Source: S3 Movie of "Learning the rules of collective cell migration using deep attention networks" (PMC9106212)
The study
The authors film large groups of cultured cells of three types (HUVEC endothelial, MDCK kidney epithelial and MDA-MB-231 metastatic breast cancer), track the nuclei, and train a neural network on the tracks to ask which neighbours matter to how a given cell turns.

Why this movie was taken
It is the representative raw recording of the MDA-MB-231 human breast cancer cells, with no drug treatment. Cells were seeded in silicone microwells on collagen-IV-coated glass-bottomed dishes and left about 16 h; the stencil was removed before imaging. Grey is transmitted light at 10x (the caption says differential interference contrast, the methods say phase contrast). Red is the overlaid fluorescent nuclear stain (NucBlue, a live Hoechst-type dye, shown in red). Single panel, 97 frames, one every 5 min, printed clock 00:00 to 08:00 (hours:minutes). Scale bar 100 µm. Where in the tissue the field lies is not stated.

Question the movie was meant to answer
How do individual cells of this type move over several hours, and how does their movement relate to that of their neighbours?

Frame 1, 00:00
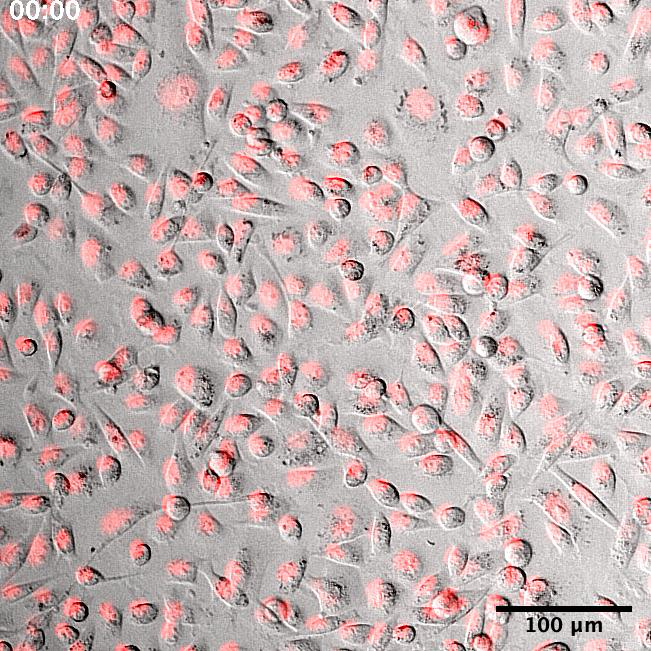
MDA-MB-231 cells are mesenchymal-like breast cancer cells that crawl largely as individuals. From other work, they make little or no E-cadherin, so they lack the strong junctions that let MDCK cells pull on one another as a sheet. Each cell moves by pushing out an actin-driven lamellipodium at its front, gripping collagen IV through integrins, and using myosin contraction to bring up the nucleus and rear. Neighbours can still matter, by blocking the path, colliding or adhering briefly. The experiment asks how much they steer a cell's turns, with NucBlue-stained nuclei marking each cell's position.

At the start, the cells form a crowded but discontinuous population, with bare substrate between them and no continuous epithelial-like sheet. Their shapes are mixed: many are short ovals or spindles, some trail long thin processes, and their long axes share no obvious direction across the field. Thin processes could be retracting tails or exploratory protrusions; only motion will tell. Scattered round, refractile cells are weakly attached, entering mitosis or dying, and some sit in small clumps. Two broad, very flat cells with large nuclei near the upper edge are probably polyploid. One frame shows polarity in shape, but not yet migration.

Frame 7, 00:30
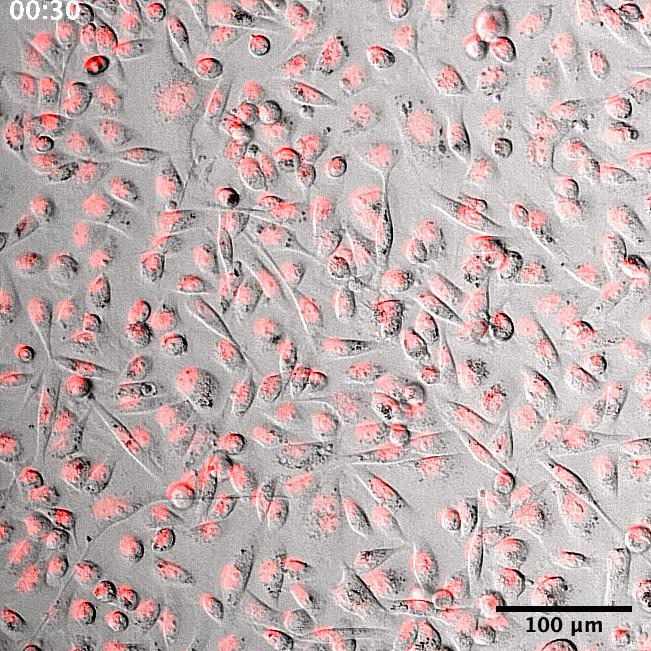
The MDA-MB-231 cells are migrating as individuals, and many change shape as well as position within half an hour. In the crowded central region, three cells touch in a short row; the outermost, granular one draws out into a spindle and crawls away by about 00:25, while the middle cell bunches against the rounder one, which stays nearly in place. Contact there breaks on one side and persists on the other, as expected if cell–cell adhesion is weak and substrate traction can win. Other cells shift by about a cell length or less, with no common direction.

Nearby, a broad triangular cell narrows to a thin strip, joined by a taut process to a nucleated cell body above it. Either a migrating cell is dragging a tail that has not yet released, or two cells are still attached; nuclear tracks alone would miss this link.

Motility is uneven. One of the two broad, flat cells and a large granular cell barely move, probably because they are widely adhered or poorly polarised, yet the other broad cell glides roughly 17 µm, so great breadth does not anchor a cell. The clump of round cells near the top also persists, so some contacts outlast this interval.

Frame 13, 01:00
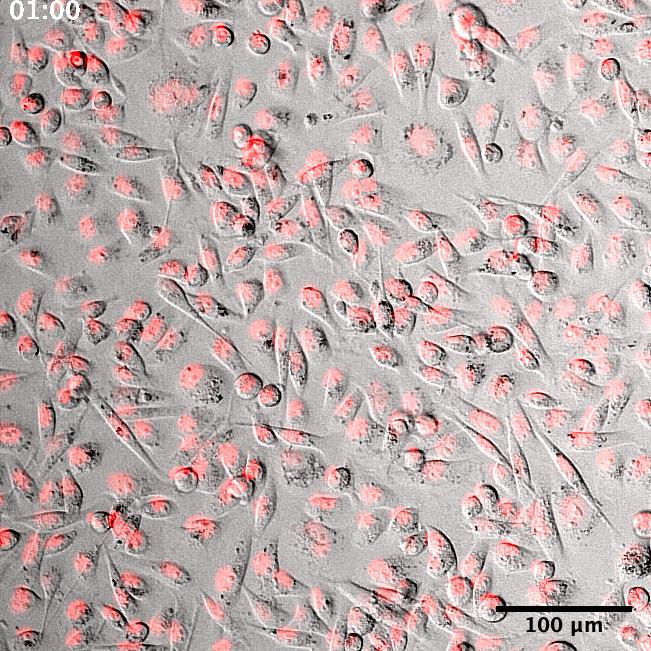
The MDA-MB-231 cells keep taking separate paths, but adhesion makes some move unevenly. The narrow cell on the taut process near the centre crawls about 50 µm away from the process's former upper attachment, trailing a long straight strand into a group of neighbours. This favours the tail interpretation: the front advances before the rear adhesions release, and myosin contraction probably keeps the tail under tension.

Below the centre, beside the stationary granular cell, two neighbouring cells meet and round up together over about 15 minutes. Both nuclei were already separate, so this is not one cell dividing. Contact may have weakened their grip on collagen, or both may have retracted independently; one pair cannot show which.

The rounded clumps also rearrange, and an elongated cell now extends from the uppermost one. Their persistence in the last note therefore does not mean stable adhesion. One broad, flat cell still barely moves; the other glides on in the same direction, about 10 µm more, slow but persistent.

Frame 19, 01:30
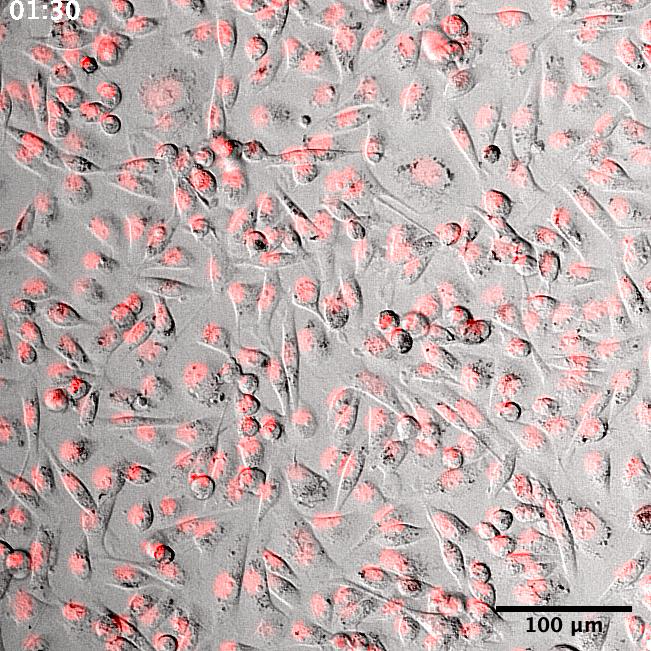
The MDA-MB-231 cells keep crawling separately, and one shows how sudden rear or front release can be. Left of centre, a spindle about 85 µm long stays stretched for 20 minutes, then within five minutes recoils into a short body beside the clump at its upper end. Its far adhesions probably let go while myosin kept the cell under tension. Such a jump would register as a sharp nuclear displacement without ordinary crawling or steering by neighbours.

The rounded pair beside the granular cell separates almost at once: one partner spreads and moves off, while the other stays round and enlarged with faint, diffuse NucBlue. By 01:30 two smaller round bodies occupy its place, so that cell was probably in mitosis, making contact-induced retraction less likely for it; chromosomes are not resolved.

Below, cells peel away from a dark clump. One broad, flat cell glides roughly 20 µm while its companion stays put, so breadth does not preclude migration.

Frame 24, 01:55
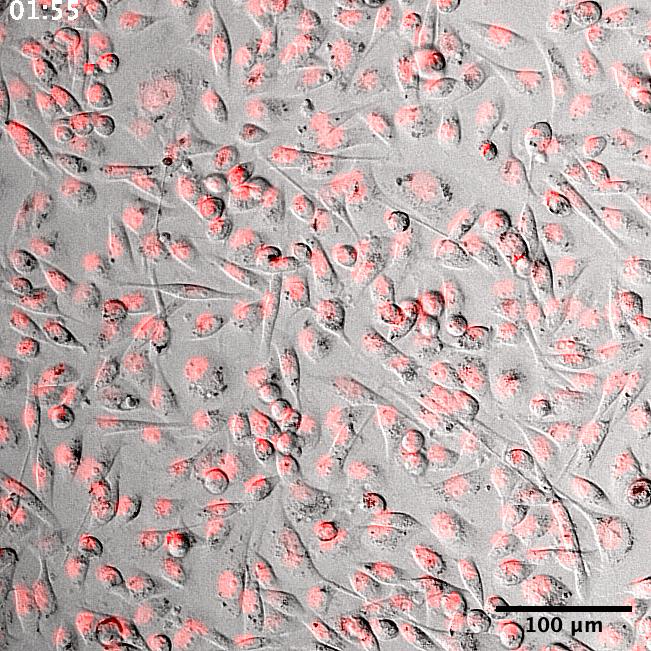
The rounded MDA-MB-231 cells regroup while the spread cells keep crawling separately. The string of round cells left of centre, beside the granular cell, leaves that cell's edge and folds into a compact clump over about 15 minutes, then loosens slightly. Its upper members blur out of focus midway, so they probably lift off the collagen, and pulling by attached neighbours could carry them along. Nuclear tracks would record this as correlated motion without lamellipodial steering. The presumed daughter cells seem to be swept into this clump still round and only weakly stained, so their mitotic origin remains unproven.

Just above, a spindle cell's nucleus slips about 17 µm within five minutes and then drifts most of the way back over the next 20, so a stretched cell can oscillate between its two anchored ends without net migration. A second thin cell lies end to end with it, and the two could pass for one very long spindle; their nuclei remain separate.

In the lower left, a long curved process disappears, most likely a retracting tail. In the upper-left clump, a cell's place is taken by small dark and stained fragments, possibly apoptosis. The large granular cell hardly moves even as its neighbours depart.

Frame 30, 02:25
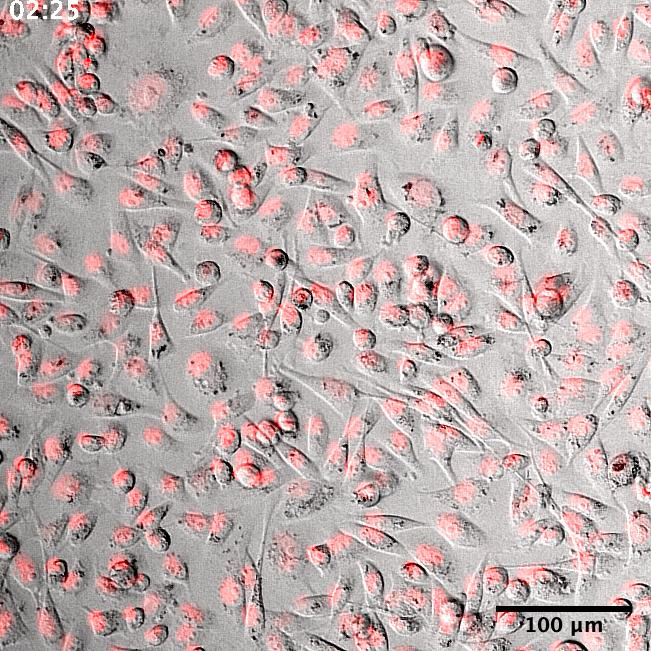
The MDA-MB-231 cells keep exchanging neighbours, and tension release again moves some of them abruptly. In the lower left, a spindle about 90 µm long holds nearly still for 25 minutes while its tail thins to a taut line. A rounder cell leaves the group below, crawls roughly 20 µm and reaches the spindle by about 02:15–02:20. By 02:25 the tail is gone and a short oval body sits near the spindle's nuclear end, touching the newcomer. Probably the distal adhesions failed under myosin tension. Contact might have prompted the release, but one coincidence cannot show that. The spindle beside the granular cell that shuttled between its anchors at 01:55 also lets go: between 02:00 and 02:05 it collapses into a round body and its nucleus jumps about 19 µm toward the end that still holds, ending roughly 26 µm from where it was at 01:55. Recoil can therefore displace a nucleus as far as much longer crawling does.

The rounded clump beside the granular cell opens out toward neighbouring round cells, and a chain of round cells to the right of centre also breaks up. Their adhesion is therefore reversible. The granular cell and both broad, flat cells barely move.

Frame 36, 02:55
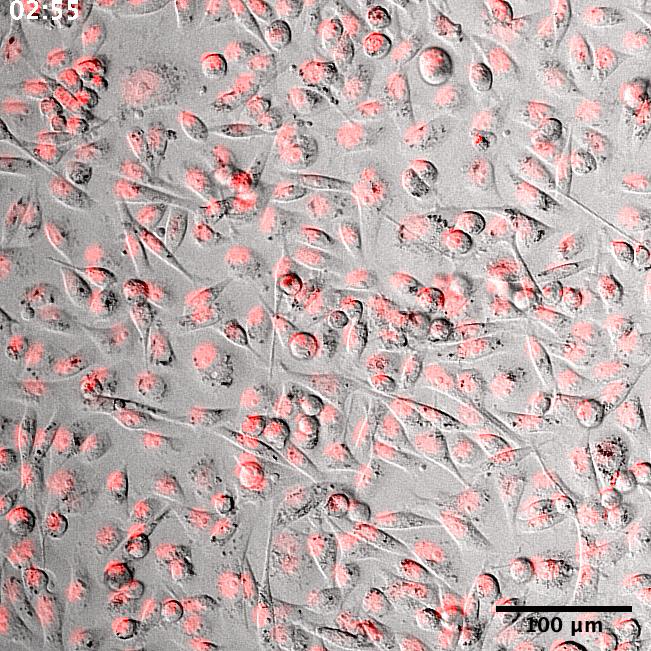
The MDA-MB-231 cells keep crawling separately, and a rounded cell can also travel far. Above the centre, a compact, weakly stained cell leaves its place and moves roughly 30 µm in 20 minutes without a visible broad lamellipodium. By 02:45 it meets a second round cell arriving from farther up, and by 02:55 the two are pressed together. Probably it is weakly attached and moves in an amoeboid way, though an unseen process could be pulling it. The finished pair resembles a dividing cell, yet formed by convergence, so the paired round bodies at 01:30 are weaker evidence for mitosis than I suggested.

Just below, the more mobile of the two broad, flat cells glides about 26 µm in the other direction, still on the course it has held since the start. Near the centre, an oval cell gradually rounds into a large sphere. That could be mitotic entry or simply loss of grip: its NucBlue stays in one diffuse, off-centre nucleus, with no condensed chromosomes resolved. In the clump to its right, some cells blur, probably as they lift off the collagen. The broad, flat cell at upper left still barely moves.

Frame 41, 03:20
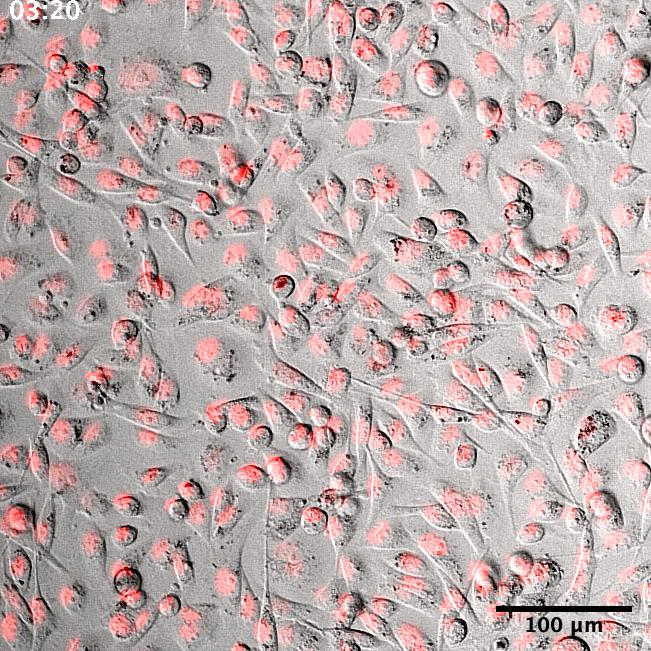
The MDA-MB-231 cells still travel separately, and their contacts can break almost as fast as they form. The round pair above the centre starts to part at 03:00 and is clearly apart by 03:10: one partner spreads into a tapered cell nearby, while the other ends about 40 µm away by 03:20, among round cells beside a granular neighbour. Because both can leave, that contact was probably a collision with little junctional adhesion.

The large sphere near the centre does not divide. It carries a narrow stained line at 03:10, where a pointed neighbour overlaps it, but by 03:15–03:20 it is an oval cell with a single ordinary nucleus, flattening again. Rounding here was therefore most likely a reversible loss of grip. In HeLa cells, interphase cells rounding after partial loss of adhesion use the same kind of actomyosin contraction as mitotic cells (PMC10165398), so roundness alone is poor evidence for mitosis.

Right of centre, a dark granular spindle rounds up by 03:15. Five minutes later a blurred arc of round cells lies beneath it, probably from the lifted clump below. A shift of about 35 µm in five minutes would suggest tension or passive drift, not crawling. The broad, flat cell at upper left barely moves.

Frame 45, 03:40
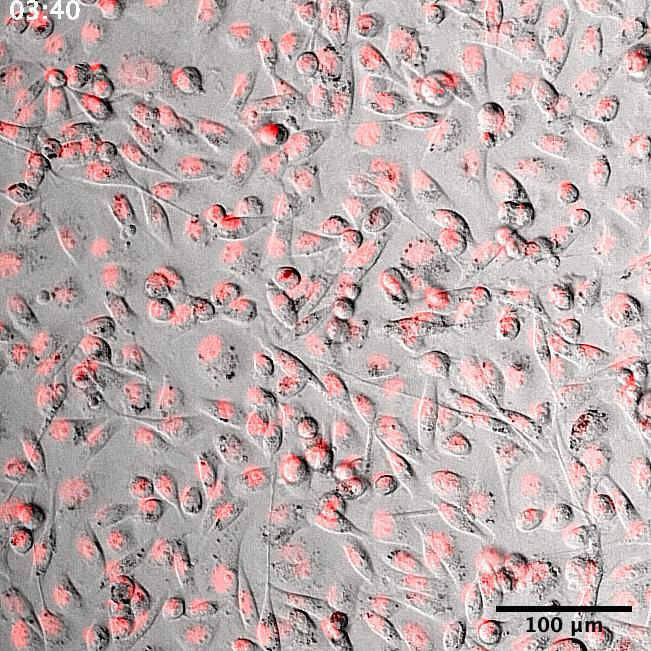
Among the MDA-MB-231 cells, the rounded, loosely attached ones now travel farthest, and in groups. Right of centre, a round pair shifts roughly 35–40 µm toward the centre in 20 minutes. The pair blurs at 03:30 and is sharp again by 03:40, lying against each other as elongated bodies, so loss of focus probably marks reversible lift-off from collagen. Nearby, a few round cells leave the top of a flat cell, which stays put, and slide about 35 µm, mostly between 03:25 and 03:35, before stacking against another cluster. Below the centre, round cells line up as a chain by 03:25, then bunch together while an end cell stays behind. Contact with neighbours, or tethers too fine to see, probably carries these cells; drift could contribute.

Left of centre, what looked like one broad granular cell is several overlapping cells: two nuclei lie side by side within its outline by 03:25. By 03:35 the shared spread outline is gone, two of the cells have rounded up and a flatter one remains beside them. Retraction of stacked neighbours explains this without a division. Spindle cells show only modest, uncoordinated shifts.

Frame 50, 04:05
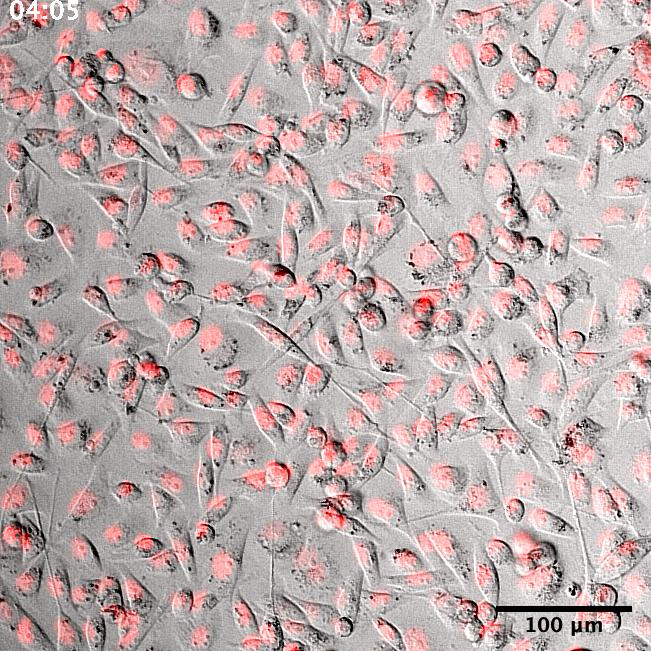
The MDA-MB-231 cells keep crawling separately, while a loosely attached group moves by collapsing. Right of centre, round cells bow into an arc over a broad, flat granular cell for about 15 minutes. At 04:00 the arm blurs, probably as it lifts off collagen, and by 04:05 it has folded into a compact cluster at its lower end, a shift of roughly 35 µm within five minutes. That end apparently stayed anchored while adhesion or tension pulled in the rest; the flat cell below barely moves, so it is not the carrier.

Near the centre, a spindle cell advances more steadily, about 30 µm in 25 minutes, away from a file of neighbours. A long, taut strand runs back past them, most likely an unreleased tail, though a tether to another cell is possible. Below it, round cells line up in a column by 03:55, then bunch again.

The round cluster left of centre loosens as some neighbours elongate. The broad, flat upper-left cell stays put.

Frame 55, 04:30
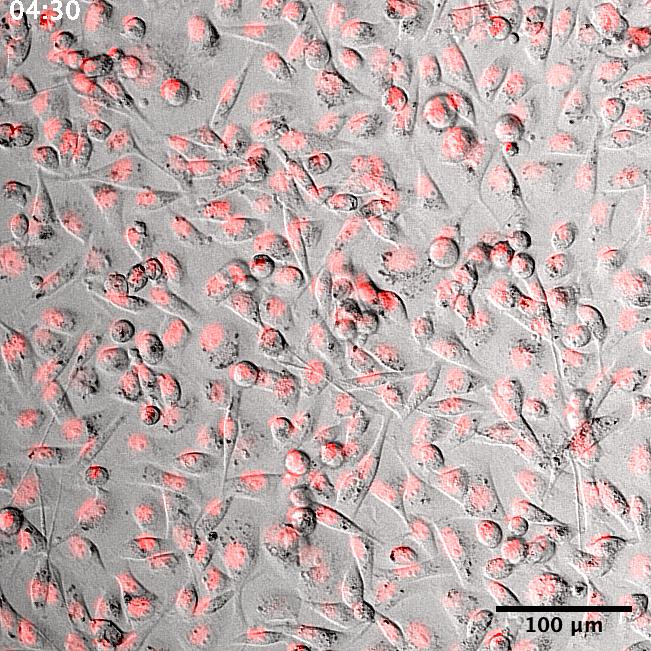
The loosely attached MDA-MB-231 cells again move as a group. The compact cluster right of centre blurs at 04:10–04:15, probably as it lifts off the collagen, then swings toward the round cells near the centre. By 04:20 it lies against them, and by 04:30 the two groups form one clump, a shift of roughly 30 µm. Tethers or cell–cell adhesion could pull it in, though drift is possible.

The broad granular cell beside its path also glides about 20 µm the same way, mostly after 04:10, so its earlier stillness was temporary; shared direction alone does not show it carries them.

Left of the centre, the steadily advancing spindle keeps going: its nucleus moves roughly 20 µm farther on, and it stays elongated through 04:15. At 04:15 a dark round cell appears directly on its rear strand as a granular neighbour about 30 µm away vanishes from its place. That neighbour probably lost its grip on collagen and was drawn onto the strand, so the two now form a pair by accident of recoil. The cluster beside the other granular cell opens into separate round cells, and a blurred clump at lower right sharpens and spreads apart, consistent with resettling. That second granular cell stays put.

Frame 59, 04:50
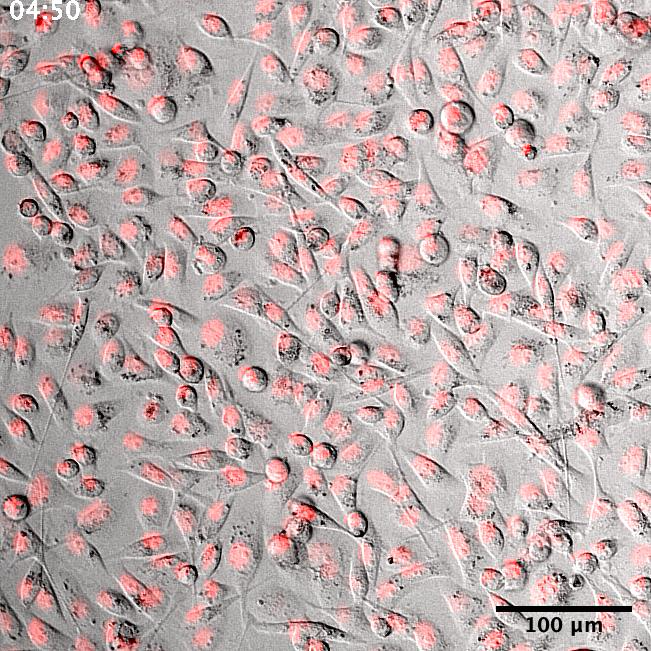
The MDA-MB-231 clump that had just merged near the centre breaks apart, so its adhesion was brief. By 04:40 it has split: two elongated, blurred cells lie on the upper side, and a few round ones below. The upper group, probably lifted off the collagen, then shifts about 30 µm back toward the broad granular cell in 10 minutes, while the lower cells end about 20–25 µm farther away. Opposite directions argue against bulk drift alone and favour separate tethers or local traction.

Left of centre, the round cells beside the stationary granular cell bunch by 04:45, then stretch into a chain within five minutes, so they stay linked yet reshape freely.

Lower down, a compact dark round cell moves steadily about 15–20 µm to touch another round cell, as a third shifts away; slow, regular movement looks more like its own motility. Beside them, a long spindle anchored at its upper tip is short by 04:50, consistent with another adhesion failing under myosin tension.

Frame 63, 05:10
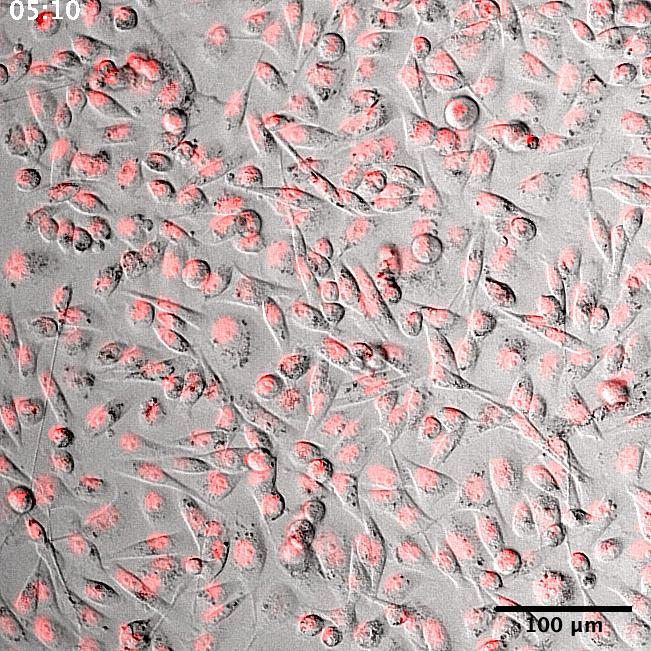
The MDA-MB-231 cells trade one loose association for another, so the chain beside the granular cell does not last. The chain stretches, and by 05:00 it has parted in the middle. The upper members stay near where they were, some lengthening into spindles, apparently regaining grip on collagen. The lower, rounder ones shift only about 10–15 µm and by 05:05 abut cells arriving from the far side, forming a new row. Both groups approach, so neighbour exchange here needs no long lift-off or drift. The granular cell barely moves.

A strand now runs past the break toward a bright, round cell below. It could be a retraction fibre or several spindles end to end. The round cell shifts roughly 15 µm as a curved body emerges from under or behind it; overlap makes division unproven.

Just above the granular cell, a spindle loses its long process by 05:00 and swings to a steeper angle. Releasing one anchor under tension probably reorients it, so a tracked turn need not mean following a neighbour.

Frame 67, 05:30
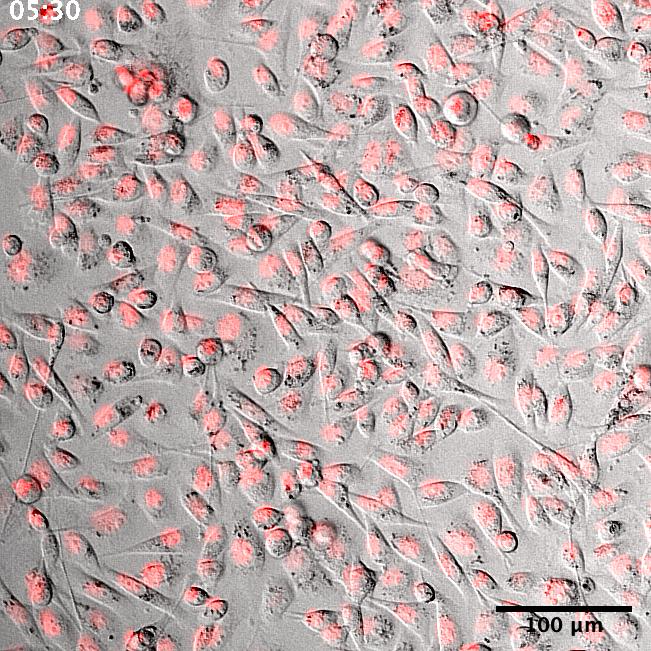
Two distinct processes are rounding the MDA-MB-231 cells. Above and left of centre, a cell among flatter neighbours swells into a sphere with central NucBlue by 05:20, then a line crosses it by 05:25–05:30. Mitotic rounding followed by division would explain this better than a collision, but overlap hides separate daughters.

Next to the stationary granular cell, several spindles shorten into compact bodies without travelling far, most likely through loss of collagen grip under myosin tension. The row that formed by 05:05 also reshapes, and its rounded cells now bunch at the granular cell's lower edge.

Below the centre, a column of round cells collapses within five minutes into a blurred, compact clump, probably lifted off the collagen. The clump holds until 05:25, then loosens. In the upper left, another group draws together more gradually over a granular cell. These clumps form at different speeds, favouring local adhesion or tethers over common drift.

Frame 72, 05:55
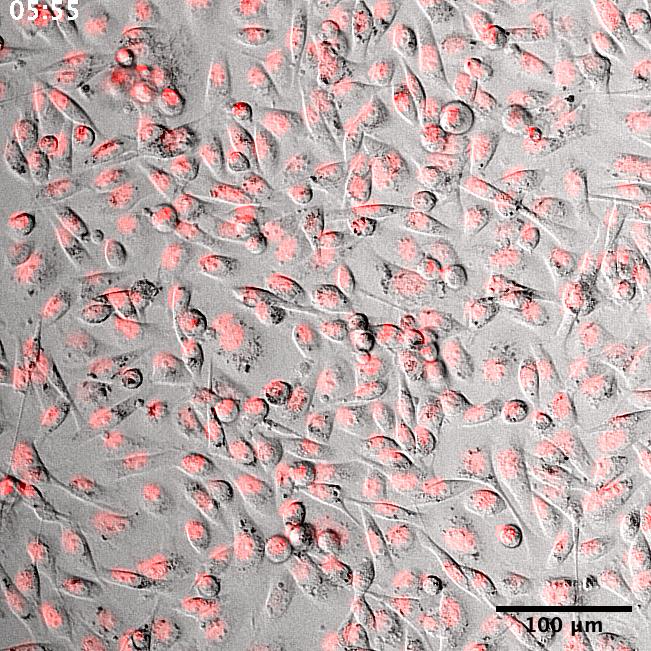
The loosely attached MDA-MB-231 cells again outpace the spread ones. Right of centre, the round cells lying against the broad granular cell merge into a blurred column by 05:40, probably lifting off the collagen. By 05:45 the column has gone and blurred cells lie about 35 µm away, past that cell's lower edge, where they open into a curved chain. The granular cell stays put, so it is not the carrier; tethers to cells below probably pull, though drift is possible.

By contrast, the rounded cells beside the other granular cell creep about 20–25 µm along its edge over the whole interval, a pace closer to crawling.

The sphere crossed by a line at 05:30 gives way to two adjoining bodies near the same spot by 05:45–05:55. This supports division, but neighbours still overlap.

Below the centre, the lifted clump sharpens into about four distinct round cells, so it probably resettled without respreading. To the right, a process over 100 µm long disappears, most likely a released tail.

